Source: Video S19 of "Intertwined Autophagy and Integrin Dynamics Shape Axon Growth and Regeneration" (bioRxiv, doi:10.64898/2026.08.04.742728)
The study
The authors culture dorsal root ganglion explants from adult mice for three days on laminin, film vesicles in the distal axons (about the last 100 µm before the tip), and test how autophagy and integrin trafficking relate to axon growth and to regrowth after cutting.

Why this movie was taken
It is part of a live-imaging check of three drugs widely used to manipulate autophagy acutely, compared with untreated axons. According to the text, this one shows berbamine (10 µM; overnight according to the methods). The mice carry a tandem RFP/EGFP-LC3B reporter. Autophagosomes carry both EGFP (green) and RFP (red) signal and look yellow; in autolysosomes EGFP is quenched, so they look red only. Single panel, green and red merged, spinning disk confocal, 63× objective, 1 frame per second for 2 min; the printed clock runs from 0 to 119 sec. The scale bar is unlabelled (10 µm in the matching figure). Which end of the axon faces the tip is not stated.

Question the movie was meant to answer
In a berbamine-treated axon, how many LC3 vesicles are there, what colour are they, and how do they move?

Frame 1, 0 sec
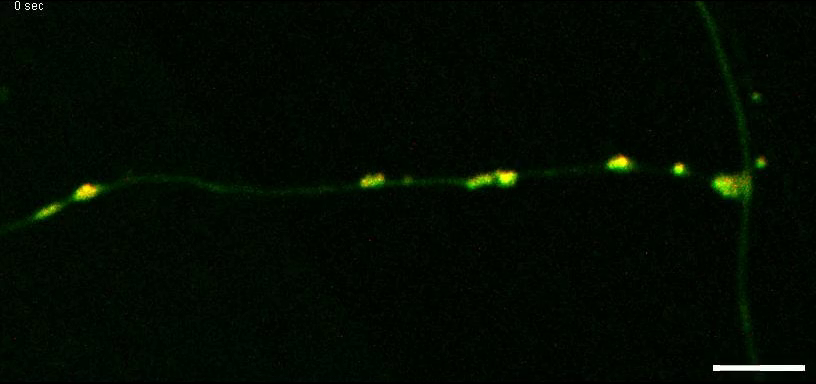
This adult sensory axon is carrying a substantial load of LC3 vesicles that have kept their EGFP, as expected if autophagosomes are not maturing. In other neurons, autophagosomes form largely in the distal axon, enclose cargo and ride dynein toward the soma, fusing on the way with late endosomes and lysosomes whose acid quenches EGFP but spares RFP. Berbamine is reported elsewhere to block that fusion by interfering with SNAP29-VAMP8 pairing, so the experiment asks whether unacidified autophagosomes pile up and whether they still move.

About eight LC3 bodies, some touching, plus a faint one, are strung unevenly along roughly 80 µm of axon. Nearly all carry both EGFP and RFP, and no clear RFP-only autolysosome stands out; the EGFP fringe on one side of several is probably channel offset. Many are 2–3 µm long, larger than a typical axonal autophagosome of about 1 µm, so they are probably clusters or swollen compartments. The shaft's weak, even EGFP is probably cytosolic LC3. A crossing neurite has only this diffuse signal, though the large body at the crossing could belong to either process.

One frame cannot show motility, nor separate failed fusion from failed acidification.

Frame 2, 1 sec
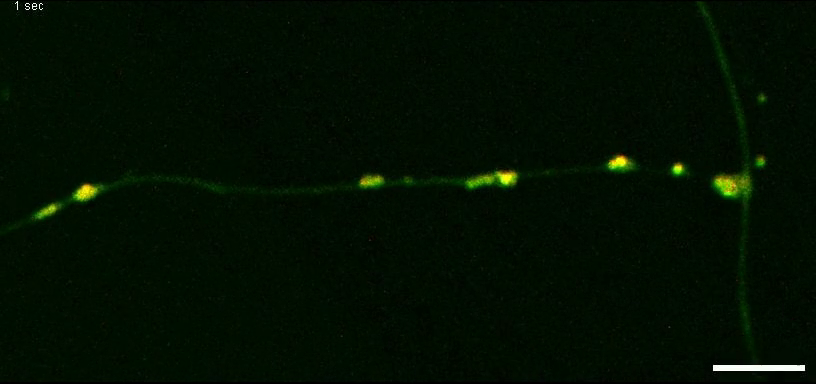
The LC3 bodies in this axon stay put and keep their EGFP over this second, so none is caught in a fast transport run. Dynein carries autophagosomes in other neurons at roughly 0.5–1 µm per second, enough to show between these frames, yet the large bodies, the touching pair and the faint body between them hold their places within about 0.2 µm. One second cannot tell a pause from lasting arrest. If the stillness persists, motor detachment, tethering or the bulk of clustered compartments could each explain it.

The only clear displacement is outside the main axon: a small, weak particle beside the crossing neurite shifts about 0.7 µm away from it, with no visible process to carry it. It is probably loose material drifting in the medium, though a neurite too thin or out of focus to see is possible, so it should not count as axonal transport.

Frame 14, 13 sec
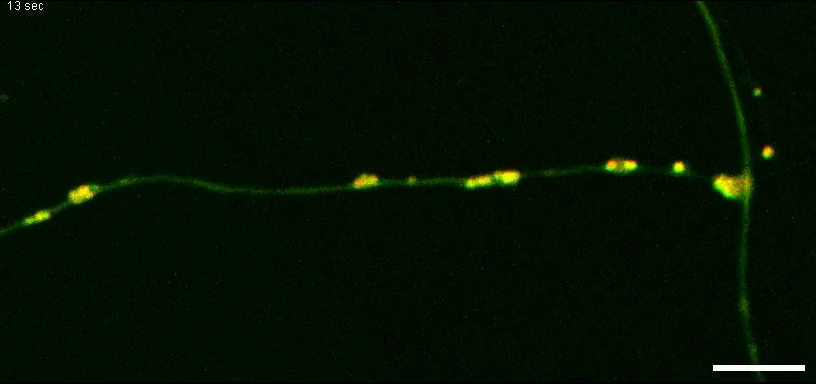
The LC3 bodies in this axon are not rigidly locked in place, but none makes a sustained transport run in these 12 seconds. The body farthest from the crossing creeps about 1.3 µm away from it, roughly 0.1 µm per second, while the faint body shifts about half a micrometre the other way. Opposite directions argue against a simple shift of the whole axon. Weak or opposed motor pulling, or slow movement of the shaft contents, could explain this.

The body two places from the crossing now shows two bright parts within a slightly longer outline, favouring a loosening cluster over one swollen vesicle, though rotation is possible. The large body at the crossing stays put.

EGFP persists, so nothing here indicates acidification; the stronger RFP tint appears across all bodies together and is probably an image-quality change. The two particles beside the crossing neurite wander back and forth, supporting Brownian drift of loose material.

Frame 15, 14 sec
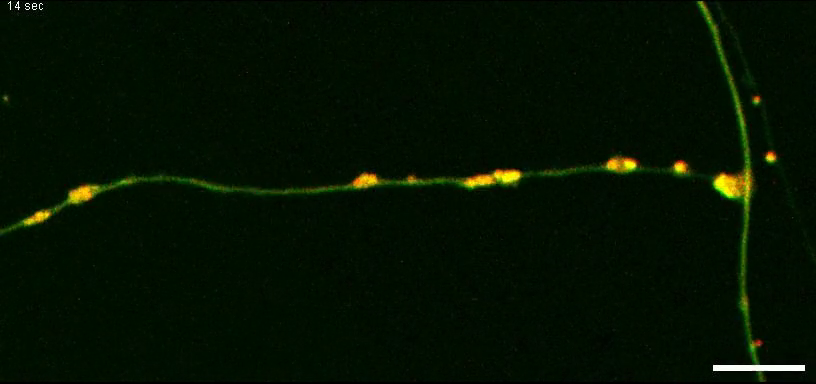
The two LC3 particles beside the crossing neurite are probably associated with a thin neurite, because a faint process now shows on either side of them. Sharper shafts elsewhere suggest that better focus revealed it. Both particles keep EGFP and RFP and shift about 0.6–1 µm roughly along the process. That speed would suit motor transport, but both sit slightly to one side of the process and wandered sideways earlier, so loose attachment to its surface fits just as well.

In the main axon, the LC3 bodies hold position to within about 0.2 µm and keep their EGFP, so the lack of fast runs continues. The two-part body still has two bright ends. Better focus also brings out a much smaller LC3 vesicle in the shaft, a few micrometres inward of the second body from the far end.

A small, mostly RFP spot now sits against the far stretch of the crossing neurite. It could be a first autolysosome, having lost its EGFP to acid, but it may simply have come into focus, and one frame cannot confirm it.

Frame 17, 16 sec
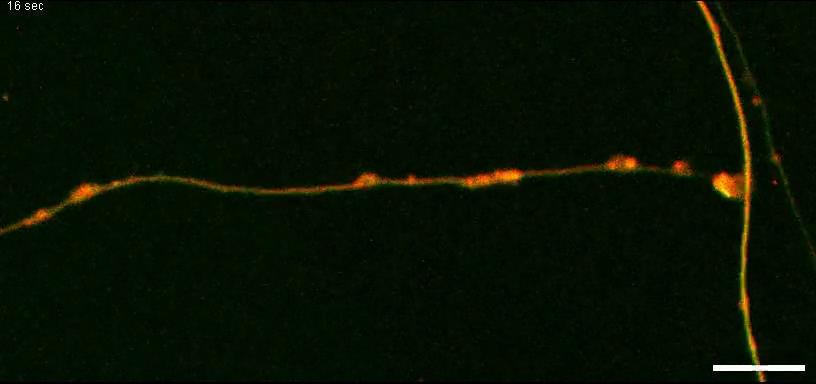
The LC3 bodies have probably not acidified, although all look much poorer in EGFP after two seconds. Fusion with lysosomes should quench EGFP body by body and leave cytosolic LC3 alone, yet the shafts of the main axon and the crossing neurite take on the same RFP-rich tint. The bodies also blur while the thin neurite sharpens, so a focus drift that affects the two channels unequally probably explains it, and colour is a poor guide to maturation here.

The main-axon bodies still make no clear run; apparent shifts of up to about half a micrometre are no larger than the blur. The two-part body keeps both bright parts.

The thin neurite now shows clearly alongside its two fading particles, strengthening the view that they are associated with it. The one nearer the main axon's level shifts about 0.6 µm, mostly across the neurite, while the neurite keeps its line. That fits a loosely held particle or refocusing better than transport.

The candidate autolysosome beside the crossing neurite is no longer distinct, so it remains unconfirmed.

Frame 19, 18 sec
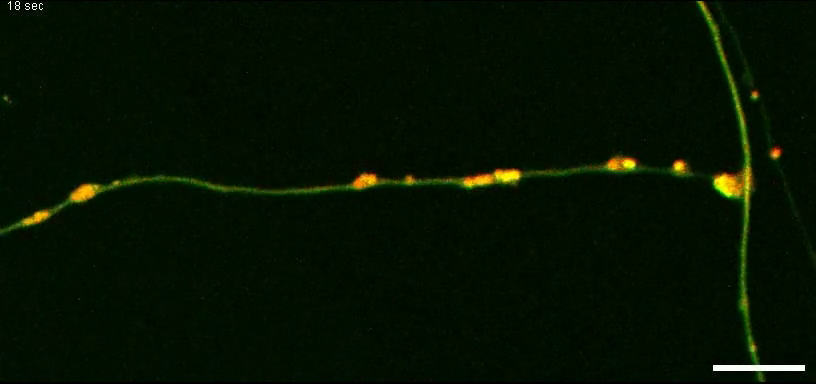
The LC3 bodies did not acidify: EGFP returns over two seconds in every body and in the cytosolic LC3 of both main shafts, together with sharper outlines. Quenched autolysosomes would not all recover at once, so this strengthens the focus-drift explanation, and the bodies still look like unacidified autophagosomes, as expected if berbamine blocks fusion. RFP remains stronger relative to EGFP than in the first 12 seconds, in bodies and shafts alike, so the new focus favours RFP and colour should be compared only from here on.

The main-axon bodies again make no transport run; shifts of up to about half a micrometre at the far end are within the refocusing error. The body two places from the crossing resolves into a brighter, EGFP-rich part beside a dimmer one, which supports separate compartments clustered together.

The particles on the thin neurite jitter by up to about 1 µm, one jumping sideways and back while the other moves along the neurite a second later. The neurite itself keeps its line, so this unmatched wandering looks like loose tethering rather than steady motor transport. A tiny RFP-only speck near them fades away, too briefly to call an autolysosome.

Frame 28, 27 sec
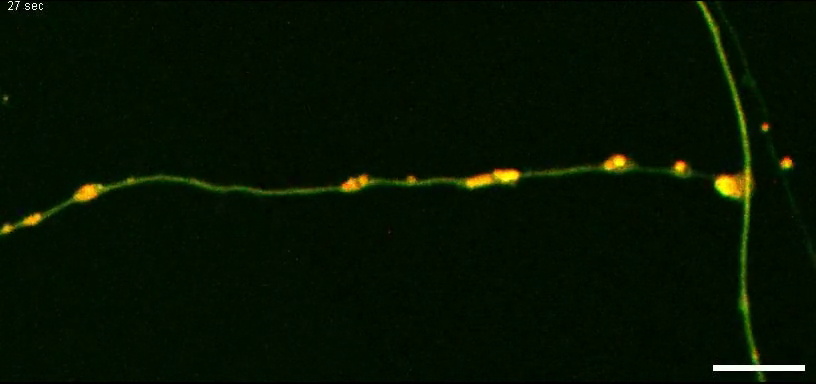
The main axon's LC3 bodies are coming apart and creeping, mostly away from the crossing, without a long run. The body farthest from the crossing stretches, then sheds a small part that slides off at up to about 0.7 µm per second after 24 seconds and comes to rest about 3 µm ahead, so a cluster has separated. The next large body holds nearly still. The body just beyond the faint one draws out into two parts over about 1.3 µm, and in the two-part body the brighter part slips nearly 1 µm past its partner. A much smaller vesicle inward of the far bodies creeps about 1.6 µm the opposite way, toward the crossing. Weak, intermittent motor pulling in both directions could loosen clusters like this. EGFP persists, so separation does not require acidification.

On the thin neurite, the smaller particle shifts about 3.7 µm along it, which could suggest intermittent transport. But both particles also swing from side to side, the larger by nearly 1 µm, off a neurite that barely moves. They therefore look loosely attached outside the shaft, where thermal motion could carry them along as well as sideways.

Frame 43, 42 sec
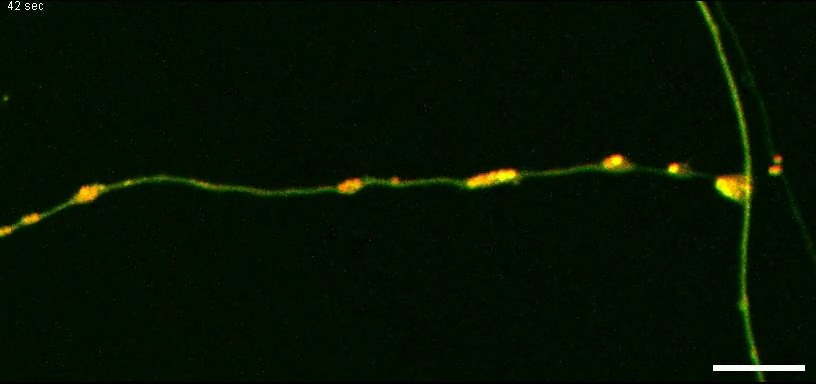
The main axon's LC3 bodies keep their EGFP and still make no long run; small shifts and regrouping continue, with no sign of bulk acidification. The faint body now creeps about 1.8 µm away from the crossing, over half of it within a few seconds, reversing its earlier drift. Such uneven motion fits weak or opposed motor pulling. The body just beyond it draws its two parts together within about 5 seconds, and the two-part body briefly separates, then closes up. These reversals weaken my reading of steady loosening: the clusters probably loosen and regroup without dispersing. At the far end, the two separated bodies keep a gap of roughly 3 µm. The body nearest the crossing slips about 0.6 µm at the end, leaving a dim trailing part.

On the thin neurite, the smaller particle shifts another 3.7 µm with a pause. It reaches the larger particle by 32 seconds and stays close, but both remain distinct, so no fusion is seen. Both still swing off the stationary neurite, so diffusion along a loose attachment explains the shift as well as transport does.

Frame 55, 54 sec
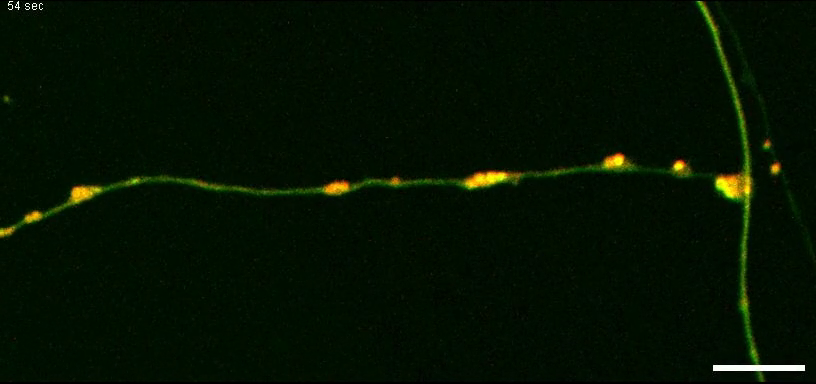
One large LC3 body in the main axon can be moved while its neighbours stay put, so the lack of transport is not a uniform arrest. The body just beyond the faint one creeps at first, then slips about 1.1 µm away from the crossing after 50 seconds, reaching roughly 0.35 µm per second or more. The faint body and a nearby shaft bend hold still, so sliding along the axon fits better than shaft stretch or sway. Motors probably gained a brief advantage or a tether loosened; one short slip is not yet a sustained run.

The body nearest the crossing returns about 0.6 µm within a few seconds, undoing its last slip. The formerly touching pair in mid-axon shows several bead-like parts, and its brightest end draws outward by about 1 µm, uncovering a dim LC3 swelling that stays behind. Vesicles therefore seem to move within or out of a fixed compartment, probably a varicosity. EGFP persists throughout.

On the thin neurite, the particles separate, close up and part again, to nearly 3 µm. Their earlier meeting did not produce fusion, and the reversals weaken steady directed transport.

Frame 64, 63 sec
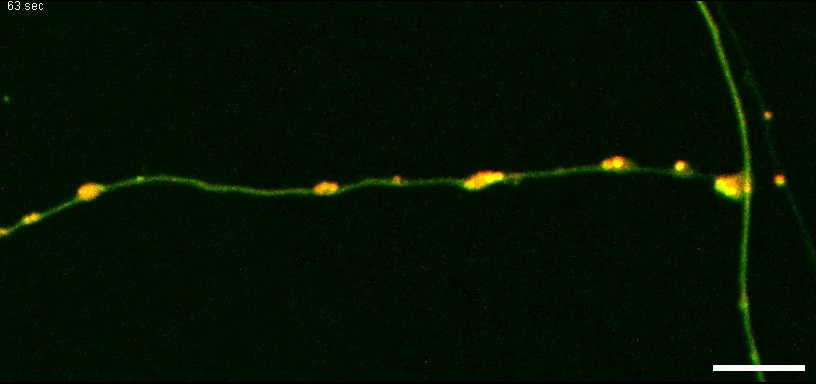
One large LC3 body in the main axon extends its slip but still does so in short bouts. The body just beyond the faint one pauses, then slides about 1.2 µm away from the crossing between 58 and 62 seconds, roughly 0.3 µm per second, and stops again. The faint body stays within about 0.3 µm, so shaft movement is unlikely; stop-and-go pulling by motors against drag or a tether is probable. The next large body outward creeps about half a micrometre the other way and rounds up, and the small vesicle beside it also drifts about 0.6 µm toward the crossing, so the axon's LC3 bodies share no direction. The mid-axon cluster becomes more compact without dispersing, again fitting a regrouping cluster.

On the thin neurite, the smaller particle jumps about 2 µm within two seconds, pauses, then moves another 1 µm. Its partner swings sideways and back, then steps the opposite way, widening their gap to about 7 µm. The neurite holds its line, so it is not swaying them; independent steps of two loosely attached particles fit best, though transport is not excluded.

EGFP persists in the large bodies, with no sign of maturation.

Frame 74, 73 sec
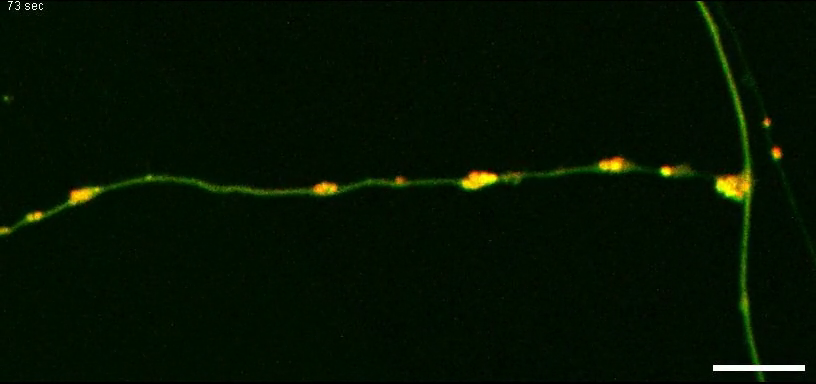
One compact LC3 vesicle, the body nearest the crossing, moves off after a brief stall. It holds still until about 68 seconds, then slides roughly 1.3 µm away from the crossing in 3 to 5 seconds, at up to about 0.4 µm per second, while its dim, diffuse part stays behind. That rate suits a motor-driven bout. The dim remainder could be a weaker LC3 compartment or a small axonal swelling that had held the vesicle. The vesicle keeps its EGFP, so it is moving without detectable acidification.

The body beyond the faint one is now stationary, and the mid-axon cluster shortens further. The rounded far body stretches and slips back outward by about 0.7 µm, undoing its earlier creep, so movement of the large bodies remains local and reversible. The small vesicle inward of it creeps another 1 µm toward the crossing.

On the thin neurite, both particles reverse: the larger returns about 3 µm, while the smaller approaches and then backs up. Their gap halves to about 3.6 µm without fusion. Such back-and-forth steps beside a stationary neurite look more like thermal wandering on a loose attachment than directed transport.

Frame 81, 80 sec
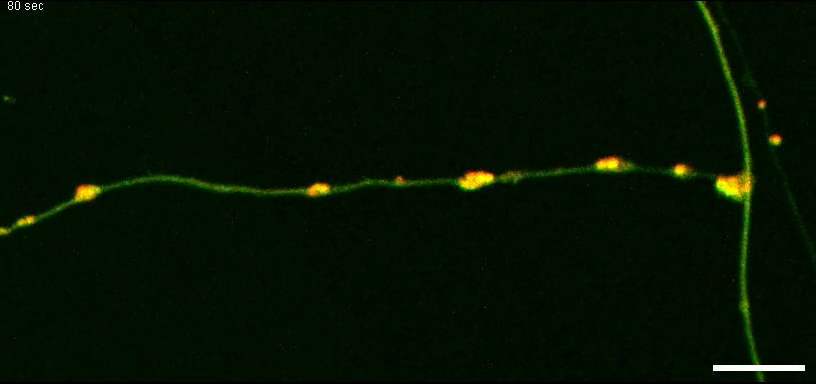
A small LC3 vesicle starts the first fast run in the main axon, so the stillness of the large bodies is not a general failure of transport. After more than a minute of slow creep toward the crossing, it reverses at about 76 seconds and races outward, covering over 4 µm in 3 seconds, about 1.5 µm per second, before disappearing at the large body in its path. It carries both EGFP and RFP, so it moves without having lost its EGFP. The abrupt start, steady direction and speed point to motor-driven transport.

The compact vesicle nearest the crossing instead reverses its outward bout. It slides about 1 µm back by 75 seconds, then rejoins the dim part it had left. An elastic tether or a switch in motor dominance could pull it back, and the dim part holding its place favours a fixed compartment or small swelling.

The body beyond the faint one shifts about 0.8 µm outward. At the far end, the body beside the outermost one slips about 1 µm outward after 78 seconds. EGFP persists. Both thin-neurite particles drift 1.5–2 µm the same way but swing sideways in opposite directions, as loosely attached particles would.

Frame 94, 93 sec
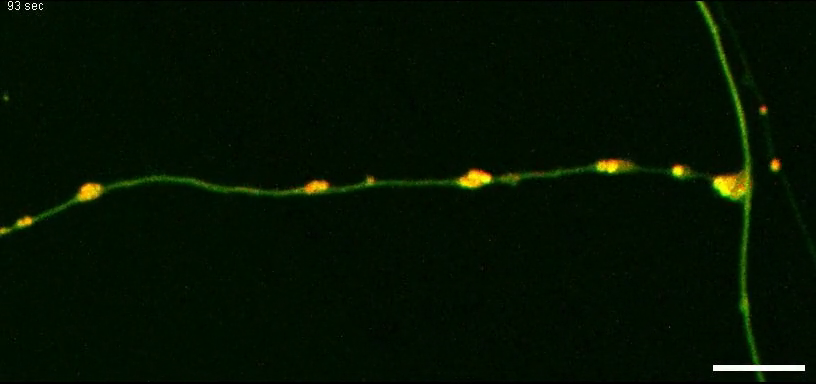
Two small LC3 compartments run outward while the bulky bodies barely move, so berbamine has not abolished transport in this axon. A small vesicle emerges beyond the second body from the far end at 82 seconds and reaches the next body by 84, at a steady 1.4–1.6 µm per second. It is probably the vesicle that ran up to the other side, making about 12.5 µm in 8 seconds; evidently it could pass the large body rather than being trapped by it. It is lost against the far-end bodies.

The faint body holds until about 84 seconds, then travels roughly 2.7 µm away from the crossing by 91 seconds, near 0.4 µm per second. It slows at the shaft bend that the body beyond it occupied at the start, perhaps a place where vesicles tend to stop. It keeps EGFP about as bright relative to RFP as that larger body does. Size or clustering may help explain why the bulky bodies stall.

The compact vesicle nearest the crossing slips about half a micrometre outward and mostly returns, still apparently tethered. EGFP persists in the large bodies.

On the thin neurite, the particles near each other, then separate to about 6 µm without fusing, again shifting both along and across the still neurite.

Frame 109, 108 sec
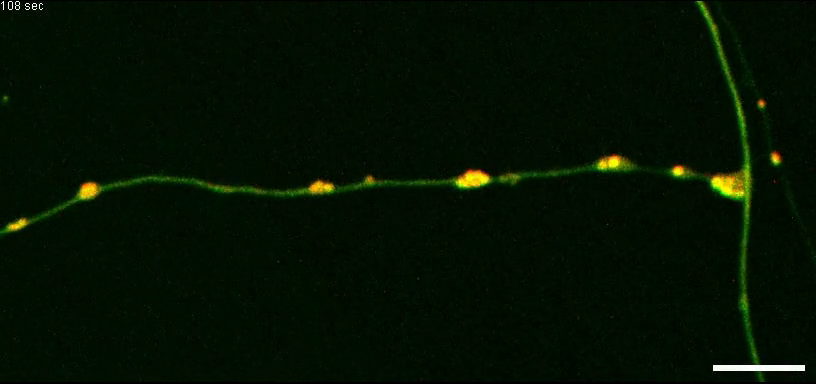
At the far end of the main axon, two separated LC3 compartments regroup and then move together, which supports loose clusters that come apart and re-form. The outermost slides 1 µm or more toward the crossing between 96 and 100 seconds, closing most of the gap of roughly 2.5 µm. By 103 seconds the two form one elongated body, which then slips about 1 µm outward, mostly after 106 seconds. A shared tether or the same motors could move both, but contact and fusion cannot be told apart at this resolution.

The faint body's run has ended: it stays within about 0.2 µm, so its motility too is intermittent. The body beyond it resolves into two parts and creeps about half a micrometre toward the crossing, reversing its earlier direction. The other large bodies stay in place, and EGFP persists.

On the thin neurite, the smaller particle drifts toward its partner by over 1 µm, then backs up about 3 µm by 103 seconds, while the partner stays near its place. The two swing sideways independently and the neurite keeps its line, so loose attachment rather than neurite sway explains the sideways motion.

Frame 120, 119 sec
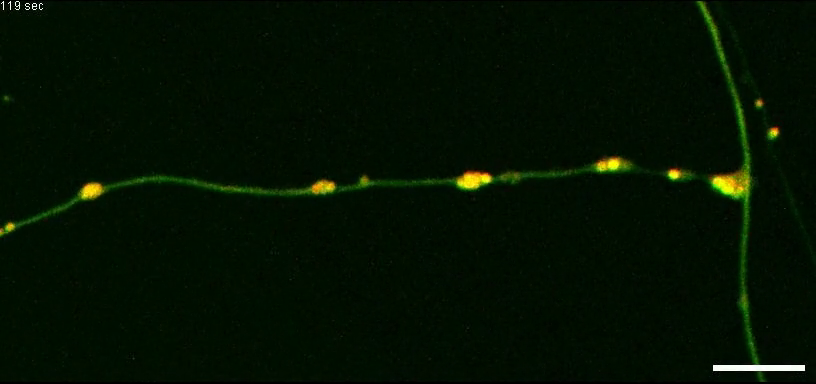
In the main axon, the joined far-end pair slips about 1 µm outward and resolves into two parts again, one nearly leaving view, so its members probably touched rather than fused. The compact vesicle nearest the crossing and the faint body each creep about half a micrometre outward; the large bodies stay put.

On the thin neurite, the larger particle drifts about 3.3 µm toward its partner from 110 to 119 seconds, and the gap falls to 3.5 µm without fusion. Over the whole movie, though, both particles wander like Brownian particles confined near the neurite: their spread along it grows in proportion to time, at about 0.1–0.2 µm² per second, and successive steps are unrelated. They also swing to either side of a nearly still neurite. They are probably shed fragments or blebs loosely held on its surface, not transported autophagosomes.

Over two minutes, the large LC3 bodies kept their EGFP and mostly moved locally and reversibly, while one small vesicle made a fast run. This fits berbamine blocking maturation without abolishing transport. In breast cancer cells it left lysosomal pH unchanged (PMC5833711), which would favour failed fusion, but one axon without a control cannot establish drug causation or separate failed fusion from failed acidification.

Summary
LC3 marks autophagosomes. In other neurons dynein carries them toward the soma while lysosomal fusion acidifies them and quenches EGFP. Here the autophagosomes stay unacidified and the large ones mostly stall. At 0 sec about eight bright LC3 bodies and a faint one, many probably clusters, sit along roughly 80 µm of axon. At 14–16 sec all bodies and shafts turn RFP-rich, but EGFP returns by 18 sec, so focus or channel changes explain it better than acidification.

Large bodies move in short, mostly reversible bouts. The body beyond the faint one creeps, slips outward (away from the crossing) at 50–62 sec and ends roughly 5 µm from its start. The compact vesicle nearest the crossing advances after 68 sec and returns by 80. The far-end body splits at 24–27 sec; the pair rejoins by 103 and parts by 119. The large body at the crossing stays put. Small compartments go further: a tiny vesicle that had crept toward the crossing reverses at 76 sec and runs outward about 12.5 µm by 84, apparently past a large body, and the faint body runs about 2.7 µm at 84–91 sec. Two particles beside a thin neighbouring neurite wander along and across it like loosely attached Brownian particles.

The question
The movie answers this partly. Number: about nine bodies in 80 µm (0, 119 sec), plus the tiny vesicle visible from 13 to 84 sec; a minimum because clusters hide members. Colour: the large bodies carry both EGFP and RFP at 0, 42, 80 and 119 sec, as autophagosomes should, and so do the faint body and the tiny vesicle; no RFP-only vesicle is confirmed in the main axon. The RFP:EGFP balance about doubles across the focus change and then eases as RFP fades, so partial quenching cannot be measured. Motion: large bodies mostly stationary, with brief slips at 0.3–0.5 µm per second and net shifts mainly outward; one fast run at about 1.5 µm per second. Without the tip's position, retrograde and anterograde cannot be assigned. One treated axon without a control cannot show that berbamine caused this.

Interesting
1. Dim LC3 swellings remain where bright bodies shift away, notably beside the mid-axon cluster from about 46 sec and behind the compact vesicle (73 sec). The faint body also stops at the bend that a larger body had left. These may be varicosities that trap autophagosomes. Fairly sure they persist, unsure what they are. Test: image a cytosolic fill and microtubules, and score where vesicles pause.

2. Only the small compartments run (76–91 sec), and the tiny vesicle keeps its EGFP and seems to pass a stalled large body. So the track is open and maturation is not needed to move; clustering, size or tethering may limit the large bodies. Moderate confidence that transport works, low confidence about size, from two vesicles. Test: correlate size with run length across many axons, resolve clusters by electron microscopy, and label dynein and kinesin.

3. LC3 bodies touch, regroup and separate (far-end pair, 103–119 sec). Contact without fusion could reflect tethering with blocked SNARE pairing, or simple crowding. Confident of separation, unsure of cause. Test: compare untreated axons and SNAP29 or VAMP8 loss, with a lysosome marker.

4. The particles beside the thin neurite carry EGFP and RFP but swing up to about 1 µm off a nearly still shaft. They could be shed axon fragments. Confident they are not simply carried inside the shaft, unsure of identity. Test: a membrane dye, or gentle flow to see whether they wash off.

